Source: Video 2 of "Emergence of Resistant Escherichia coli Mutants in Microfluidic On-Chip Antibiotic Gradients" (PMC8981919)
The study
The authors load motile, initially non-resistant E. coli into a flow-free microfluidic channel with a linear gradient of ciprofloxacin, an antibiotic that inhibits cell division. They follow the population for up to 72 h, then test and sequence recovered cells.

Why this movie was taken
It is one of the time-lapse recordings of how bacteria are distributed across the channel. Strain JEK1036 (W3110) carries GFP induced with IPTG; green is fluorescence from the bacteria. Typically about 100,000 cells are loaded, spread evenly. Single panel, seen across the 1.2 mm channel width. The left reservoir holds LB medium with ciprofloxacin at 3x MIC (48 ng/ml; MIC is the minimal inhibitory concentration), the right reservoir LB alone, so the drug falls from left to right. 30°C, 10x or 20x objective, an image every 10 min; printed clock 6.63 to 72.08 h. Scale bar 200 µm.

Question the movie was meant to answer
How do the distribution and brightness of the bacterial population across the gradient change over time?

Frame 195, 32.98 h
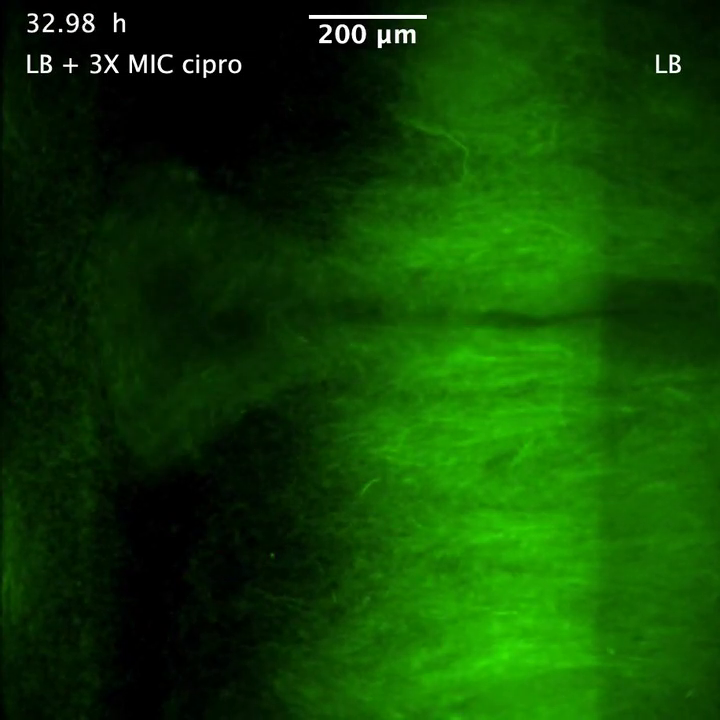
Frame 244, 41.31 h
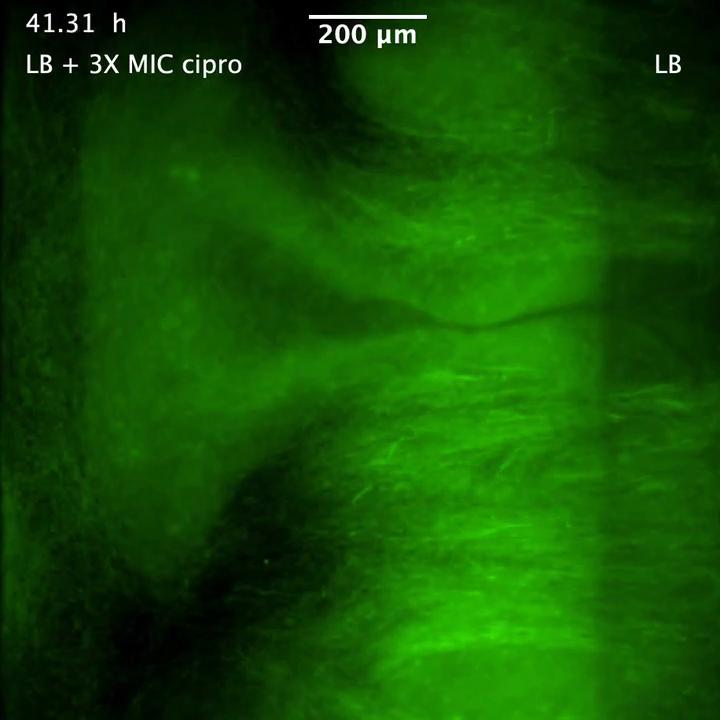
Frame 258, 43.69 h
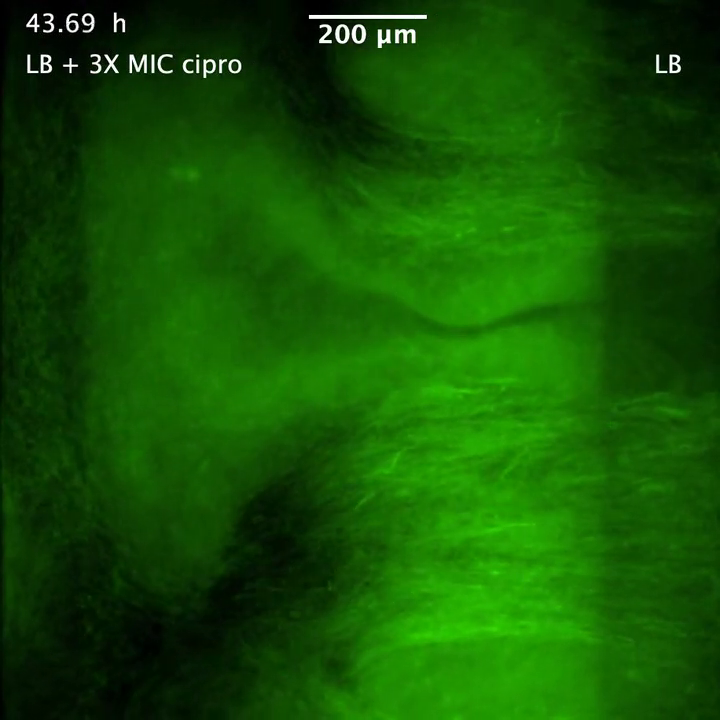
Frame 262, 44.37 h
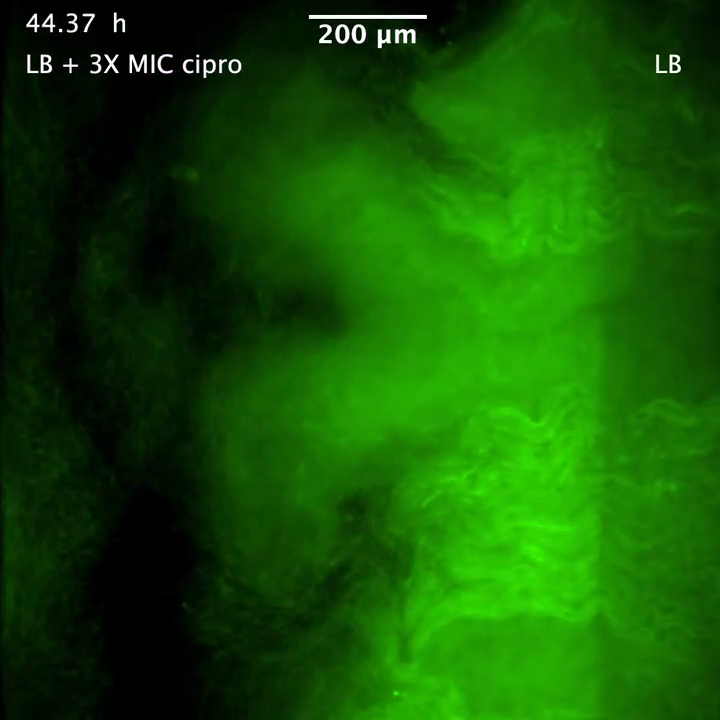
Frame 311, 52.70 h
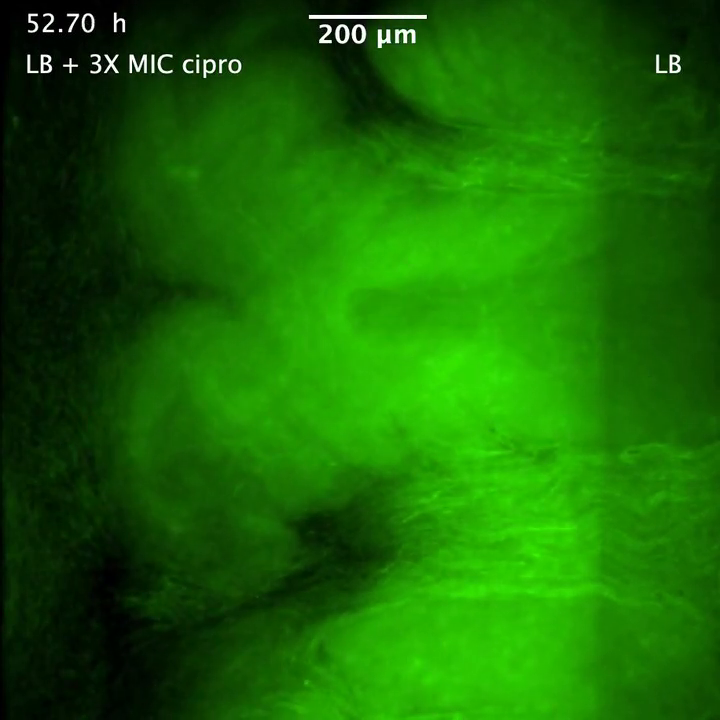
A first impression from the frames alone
The population segregates into smooth domains and compacted filament bands. Seen: besides the corridor population, two separate smooth domes emerge from the LB side by about 31-36 h and enlarge. The filaments between them are bent, squeezed and gathered into thin bands that persist to the end with sharp borders. The domes do not start as dim as the finger. Established: in other systems rods of different length or adhesion can demix when crowded. Inference: length-based or adhesion-based demixing, plus growth pressure, may sort possible dividing variants from division-blocked filaments. Several domes could be independent clones or a single lineage entering at several weak points, and their differing GFP hints at different histories.

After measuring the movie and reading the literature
Smooth bacterial domes squeeze streaky cells into bands
In one recording of E. coli in a ciprofloxacin gradient, three smooth patches enlarge while the streaky material between them narrows into two bands; simple pushing fits the one border measured, and sorting of cells by length was not tested.

The tests this claim most needs could not be run: cells are not resolved, so their length, genotype and growth are unknown. What follows is about shapes and motion in one field of one movie.

Three smooth masses separated by two streaky bands are there. At frame 420 fine-scale signal is about three-fold higher in the bands than in the brighter masses. Both bands narrow, the lower from 391 to 215 µm and the upper from 212 to about 140 µm. The bottom mass is visible by about 23.6 h, earlier than the first reader said, and both edge domes are cut by the field, so where they enter is not shown.

For the lower band, pushing fits. Between frames 190 and 254, 14 of 14 tracked streaks move towards its middle. The bottom-dome border advances at about 4.1 µm/h beside a streak at about 3.9 µm/h. That comparison covers one of three masses, before the disturbance only.

Several measurements go against a neat story. The upper band is squeezed from the corridor side only: all its streaks move up, and material by the top dome is nearly still at frames 230-244. The lower band shows no opposed motion at frames 185-195. Alignment rises clearly in one of two bands. Squeezed strips lose fluorescence, 26% before and 64% after the disturbance as width times intensity, so cells or GFP are lost, bleached or moved out of view. The pre-dome control is weak. At frames 258-262 an abrupt shift wrinkles the streaks; it adds bending but follows the convergence.

I take pushing by enlarging masses as the best account: about 80% for the lower band, 65% for both. That a growth advantage drives it (70%), and that the cells are short (60%) or resistant (45%), are inferences, partly from the paper's report of fast-growing subpopulations and rods among filaments. Demixing is unsupported by the one border tested, but it is not excluded.

Movie 1, same dose, shows no domes (0 of 1). A 6x MIC still in Fig. 1F looks alike.

Fig. 1E of the source paper already shows the endpoint and the text describes the streams. What remains new is narrow: the measured band narrowing and one border moving with its neighbours. Pushing by growing cells is known, and sorting by shape is a known possibility. Imaging cell length across a border and sampling each dome separately would decide it.

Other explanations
1. Demixing by cell length. FOR: sharp borders; shape differences can sort cells (review). AGAINST: at the one border tested, streaks move with it and none visibly crosses. That is weak evidence, because single cells are unresolved and demixing could precede or accompany pushing. About 10% as main driver, not excluded as contributor.
2. Demixing by adhesion. FOR: isolates differ in biofilm formation; filaments attach less. AGAINST: no specific evidence; untested here. About 5%.
3. Material pushed in from outside the field. FOR: both domes cut by the edge. AGAINST: the corridor mass is within the field. Untested; about 15% for the domes.
4. Thick or out-of-focus mass makes patches look smooth. FOR: widefield, bright masses. AGAINST: the bottom border displaces streaks, so that mass is mechanically real. About 25% as contributor to smoothness.
5. Abrupt disturbance at frames 258-262. FOR: jump and wrinkling; no cause found in the text read. AGAINST: convergence precedes it. Contributor to bending only.
6. Device edges. AGAINST: right edge fixed and vertical (x 597-602), borders run across it and move. Under 3%.
7. One lineage or several clones: cannot tell.

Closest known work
Nearest: PMC8981919 (opened; source). Same recording, endpoint and fast subpopulations. Left as new: only the measured narrowing and the border-with-streak motion at one dome.
PMC5493792 (opened, passages): simulations and experiments on faster mutants surfing at a colony front; shorter cells surf better. Same: growth plus mechanics. Differs: no drug-made filament mat.
PMC10089160 (opened, passages): growing cells push others out of the growth layer. Differs: clone-size question, yeast microfluidic device.
PMC11842706 (opened, passages): review; shape or size differences can sort cells, citing Smith 2017 (PMC5255625, tried in a check, not available, not read).
PMC6533293 (abstract only): buckling in chaining B. subtilis biofilm; resembles the wrinkling.
PMC11416667 (abstract only): genealogical enclaves in growing colonies.

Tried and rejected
Automatic bar length (147 px, includes text) rejected. Bottom border by texture drop jumped between edges. Post-disturbance border by intensity jumped 595->582 with a sign flip, so that speed is unused and border-with-streak agreement is untested after frame 258. Top-dome and corridor borders were not tracked. PIV inside smooth masses rejected. Streaks y 400-450 after frame 268 set aside for poor matches. Pre-dome control weak (matches 0.23-0.97). Wrinkle wavelength: no clear peak. Movie 1 streak tracks have weak matches (down to 0.53), so its uniformity, not tracking, is the negative. No duplicated frames. Late corridor is near the display limit (mean 234); relation of display to raw counts unknown. PMC5255625 not available.

